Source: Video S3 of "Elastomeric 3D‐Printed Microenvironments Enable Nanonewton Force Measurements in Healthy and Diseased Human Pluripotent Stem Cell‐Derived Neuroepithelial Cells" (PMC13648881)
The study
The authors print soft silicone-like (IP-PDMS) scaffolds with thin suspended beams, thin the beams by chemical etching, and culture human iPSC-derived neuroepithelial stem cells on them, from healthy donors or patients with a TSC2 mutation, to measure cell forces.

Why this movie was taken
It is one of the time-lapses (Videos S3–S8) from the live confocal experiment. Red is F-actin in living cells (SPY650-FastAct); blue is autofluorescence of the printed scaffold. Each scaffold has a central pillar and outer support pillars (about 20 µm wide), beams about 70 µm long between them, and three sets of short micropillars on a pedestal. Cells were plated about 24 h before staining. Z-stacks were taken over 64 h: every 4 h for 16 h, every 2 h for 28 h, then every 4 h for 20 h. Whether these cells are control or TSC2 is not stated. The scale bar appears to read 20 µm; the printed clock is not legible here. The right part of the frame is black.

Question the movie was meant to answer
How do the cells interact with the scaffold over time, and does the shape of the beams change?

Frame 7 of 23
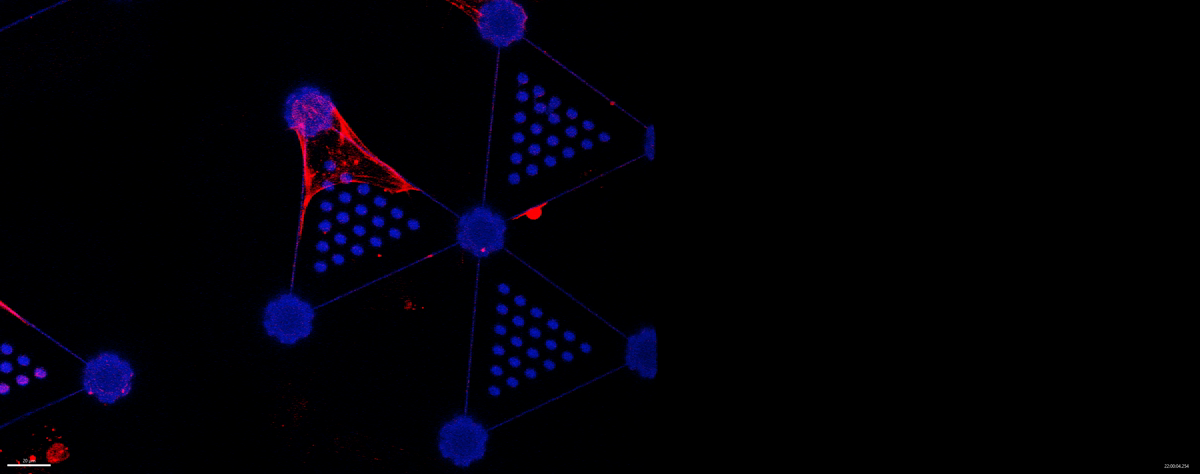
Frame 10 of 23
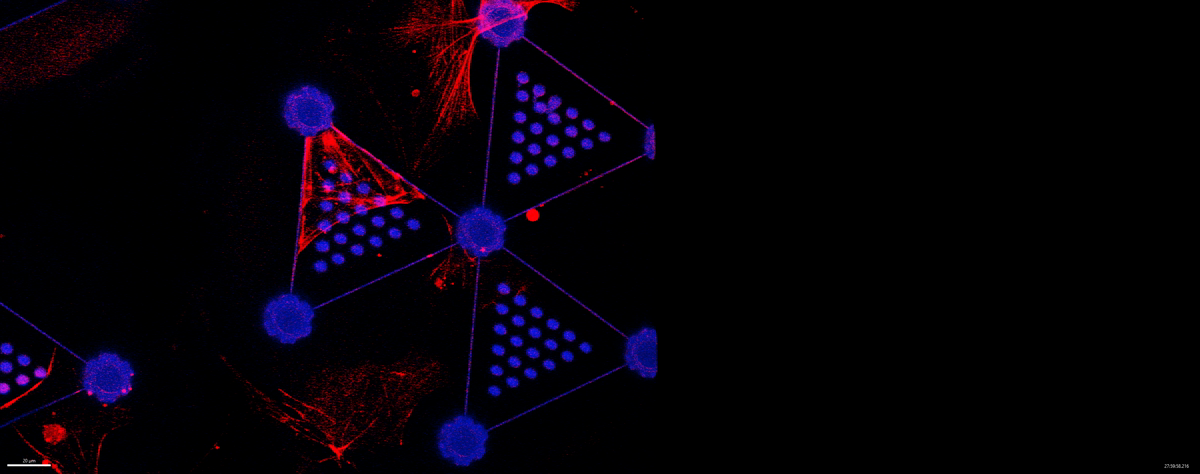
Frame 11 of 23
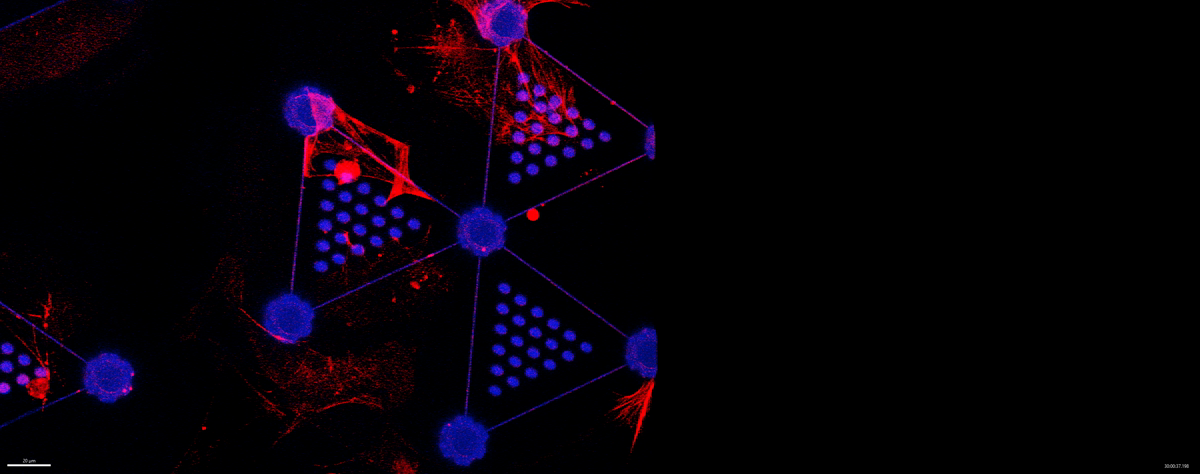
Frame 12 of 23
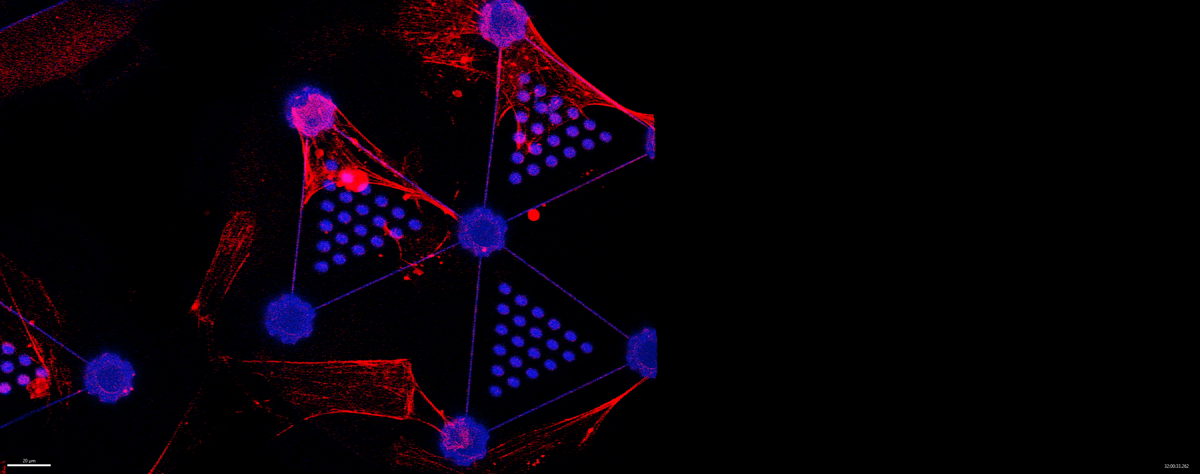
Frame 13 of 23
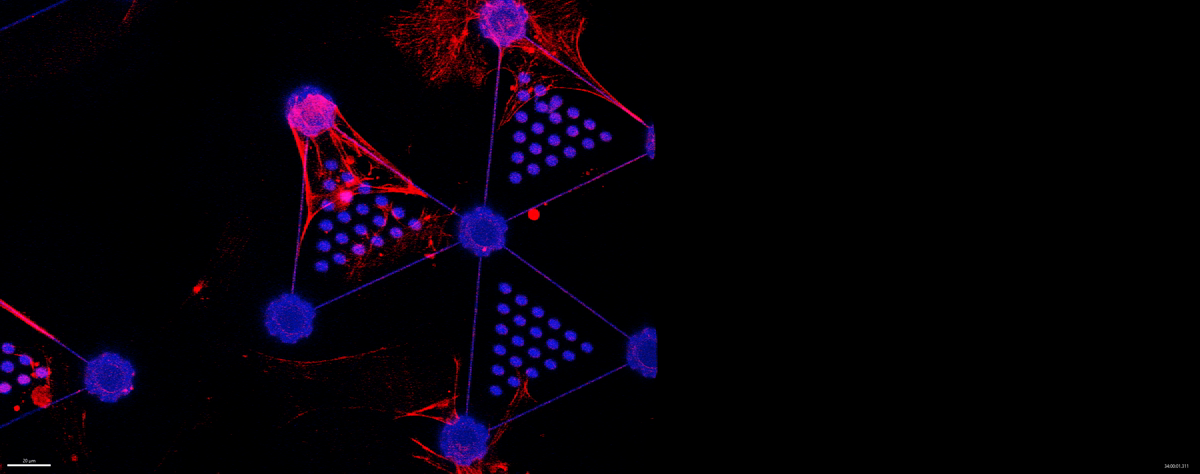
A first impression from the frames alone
A long-stationary round body shrinks and shifts only after the spreading sheets reach it: possible clearance by neighbours. Seen: the body stays round and almost fixed from about frame 8 to 17. F-actin from the upper sheet and the central-pillar cable then reaches the same place. In frames 18-21 the signal there looks smaller and lies nearer the central pillar, and by frame 22 no clear body remains. Established: neuroepithelial and other non-professional phagocytes can engulf dying neighbours. Inference: the sheet may have dragged, broken up or engulfed a dying cell. The timing suggests contact mattered, but this is one event.

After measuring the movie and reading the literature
Cell layer covers and displaces a cell remnant
In one event, a small round remnant of a cell sat still on a thin beam for 18 hours while slowly shrinking, then was moved and covered by neighbouring cells and was no longer found as one body within about 6 to 10 hours; whether the neighbours ate it was not tested.

Engulfment was not tested here: there is no death marker, membrane label, acid-sensitive dye or raw z-stack, and the one test for fragments, puncta density, found no clear excess over other sheets. What follows is one event, one of one such body in this field.

The round body is real. At 16 and 20 h a faint actin ring, like the outline of a small cell, lies on the beam at this place; at 22 h it is a bright body with two arms along the beam, and by 24 h a sphere about 5 µm wide. The ordinary reading is a cell that rounded up and died where it sat.

For 18 h it stays fixed to within scaffold drift, but it shrinks. Its area falls by 26% by 38 h, while all other detected actin is far away, and by 36% by 42 h. The oblique render gives a similar fall. A fixed bright spot on the pillar does not shrink over the same frames, so bleaching is unlikely. The first reader's statement that it shrinks only after the sheets arrive is therefore wrong.

What changes at contact is its position. Clear contact comes at 44 h. It then moves 4 to 19 px per frame, ends nearer the central pillar at 48 h, is replaced by two small spots at 50 h, and has no distinct successor at 54 h. In oblique renders it carries actin strands at 44 h and is not recognised at 46 to 48 h, while the top view still shows it brightly. It was then beneath or inside the cell layer; the data do not separate these.

Displacement and covering by the layer is well supported, about 85%. Uptake by neighbours is about 50%. Loss from under the layer, or break-up of an already shrinking remnant, remain open. Evidence against uptake also includes the lack of a closed actin cup, a speck that left with little actin around it, and a similar body in Fig S13 that stays while a cell comes and goes beside it. All opened companion movies show this same field, so there is no independent repeat.

In the passages and supplement read, the paper does not discuss dying cells; by caption, its Fig 6 is this sample at the contact time, 44 h, but the image was not available. Uptake of dead cell material by neural stem cells is known. At most the suspended-beam setting is new.

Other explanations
1. Dragged under the layer, then detached and lost, about 0.27. For: it moves with the layer, and neither view separates under from inside. Against: two smaller spots nearby at 50 h rather than one intact body; but a departure between 48 and 50 h would be missed.
2. Mechanical break-up or self-disintegration of a dead body, about 0.15. For: it was already shrinking before contact. Against: round and fixed for 18 h, then lost within about 6 h of clear contact.
3. Live rounded cell that respread and joined the layer, about 0.05. For: it was an actin-positive cell on the beam. Against: 4–5 µm wide, shrinking, still compact inside the layer at 48 h.
4. Display, focus or bleaching artefact, about 0.03. Against: scaffold steady to about 2 px, control spot does not shrink, same event in two other renders (which share the raw data, so they exclude a view artefact only).

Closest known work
Nearest opened: PMC9537123 (selected passages): rat neural stem cells, mesenchymal stem cells and Muse cells phagocytose apoptotic cell fragments, and it cites NSCs as known non-professional phagocytes. Same: neural stem cells and dead cell material. Different: added fragments, rat NSCs, uptake and its receptors actually tested. Left as new here: at most the setting, human iPSC-derived cells and a remnant on a suspended beam, with displacement before loss; uptake itself is not shown.
Not opened, abstract seen in search: PMC11390485 (hair follicle stem cells clear dying neighbours); PMC13522565 (zebrafish epithelial shape and force during apoptotic clearance); PMC12528690 (F-actin-rich remnants left where a cell died); PMC5712531 and PMC6796833 (dead-cell uptake by non-professional phagocytes).

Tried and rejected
Shrinkage starting at contact: rejected. Excess puncta as evidence of fragmentation: came out negative, 0.4–1.2 per 1000 px here at f20–22 versus 0–0.9 in other sheets. Field-wide test that stationary specks vanish only when covered: inconclusive; the detector also picked up beam texture and micropillars, and several tracked spots persisted to the end. Of three specks checked by hand, a pillar-top spot (bright 0–40 h, masked at 42 h, peak gone at 44 h) and a speck on the same beam were lost around sheet passage, but a third near (588, 172) left with little local actin, so 2 of 3 fit. Tracking the body after f18 in oblique views failed: not recognised in S7, merged with actin in S5. Independent repeat: none available.

